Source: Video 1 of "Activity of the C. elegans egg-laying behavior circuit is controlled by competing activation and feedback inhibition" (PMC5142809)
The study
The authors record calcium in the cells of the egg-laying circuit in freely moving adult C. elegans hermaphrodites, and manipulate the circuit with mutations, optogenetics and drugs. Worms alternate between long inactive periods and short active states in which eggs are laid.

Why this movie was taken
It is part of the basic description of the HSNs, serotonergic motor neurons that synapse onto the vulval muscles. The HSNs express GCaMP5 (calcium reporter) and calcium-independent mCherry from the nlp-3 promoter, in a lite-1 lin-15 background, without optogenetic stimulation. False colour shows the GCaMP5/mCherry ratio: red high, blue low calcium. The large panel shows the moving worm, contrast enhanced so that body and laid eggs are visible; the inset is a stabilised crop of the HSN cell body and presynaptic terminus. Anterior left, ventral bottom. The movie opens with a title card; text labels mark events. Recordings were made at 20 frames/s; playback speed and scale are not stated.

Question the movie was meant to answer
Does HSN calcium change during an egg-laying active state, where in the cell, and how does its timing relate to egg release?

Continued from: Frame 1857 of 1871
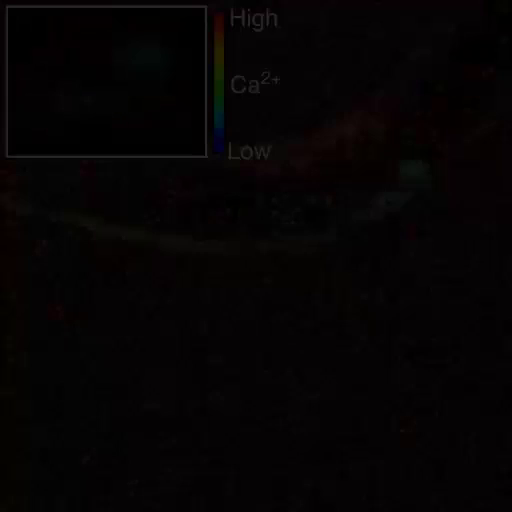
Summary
The HSNs are serotonergic motor neurons that promote egg laying. From other work, they release serotonin and NLP-3 neuropeptides as partly redundant signals that coordinate the vulval muscles, with serotonin probably raising vm2 excitability (PMC6363226). Times are movie frames, because playback speed is not stated. A title card lasts until about frame 300 and is followed by a still to about 510, taken from the decay of the first transient.

The crawling worm's HSN is near rest at frame 537. A first calcium transient, strong at the presynaptic terminus and small in the soma, peaks near 690 and decays by about 900. A second, with a larger somatic rise, starts near 1093, holds its terminal peak to about 1150 and declines to terminal rest by about 1390. The soma does not follow: it stalls at about twice its earlier resting ratio. A third starts near 1569. The authors label a released egg at 1621 while calcium is still high, and the egg is visible at the vulva from about 1629. The terminus returns to low-intermediate by about 1800, with no fourth transient before the fade-out near 1857. Excitation probably spreads through the whole neuron, opening voltage-gated calcium channels, after which pumps and exchangers restore rest at the terminus.

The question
The movie answers this partly. HSN calcium clearly changes: three separate transients begin about 420 and 475 frames apart. The location is also clear: soma and terminus both rise, nearly together, with the higher ratio at the terminus, though differing reporter content could contribute. Timing rests on one egg. It becomes visible about 60 frames after the third upstroke, as the terminus leaves its peak, which fits HSN activity preceding and promoting release. The first two transients had no visible egg, so a transient does not reliably produce one; other recordings agree that eggs come with HSN peaks but many peaks lack eggs (PMC10081309). The movie cannot establish a fixed delay, cause, or how activity differs from a long inactive state.

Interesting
1. The first two transients had no egg despite terminal peaks similar to the third, and the second lasted about as long. Serotonin's effect may accumulate, or release may need ready muscles, VC input or a positioned egg. I am fairly sure of the observation but unsure of the cause. Image HSN and vm2 calcium together, and vary the number of optogenetic HSN bursts.

2. The soma did not regain its low resting ratio after the second transient, while the terminus did, and the egg-laying transient rose from this raised level. After the first transient the soma had recovered before the terminus, so slow clearance from a bulky cell is a poor explanation. Mild lasting depolarisation or slow buffers are guesses. Confidence is moderate, because ratios come from a colour scale in one cell. Use long recordings with raw ratios, and combine them with a voltage indicator.

3. All three upstrokes came with the vulval region on or near the posterior flank of a dorsal bend, and none inside a ventral bend. The worm also took up similar postures without an upstroke, and reversals and forward runs after the egg brought none, so posture is not sufficient. It may gate an already primed HSN, or this may be chance. Confidence is low, with three transients in one worm. Align many transients to vulval curvature, then repeat in immobilised worms.

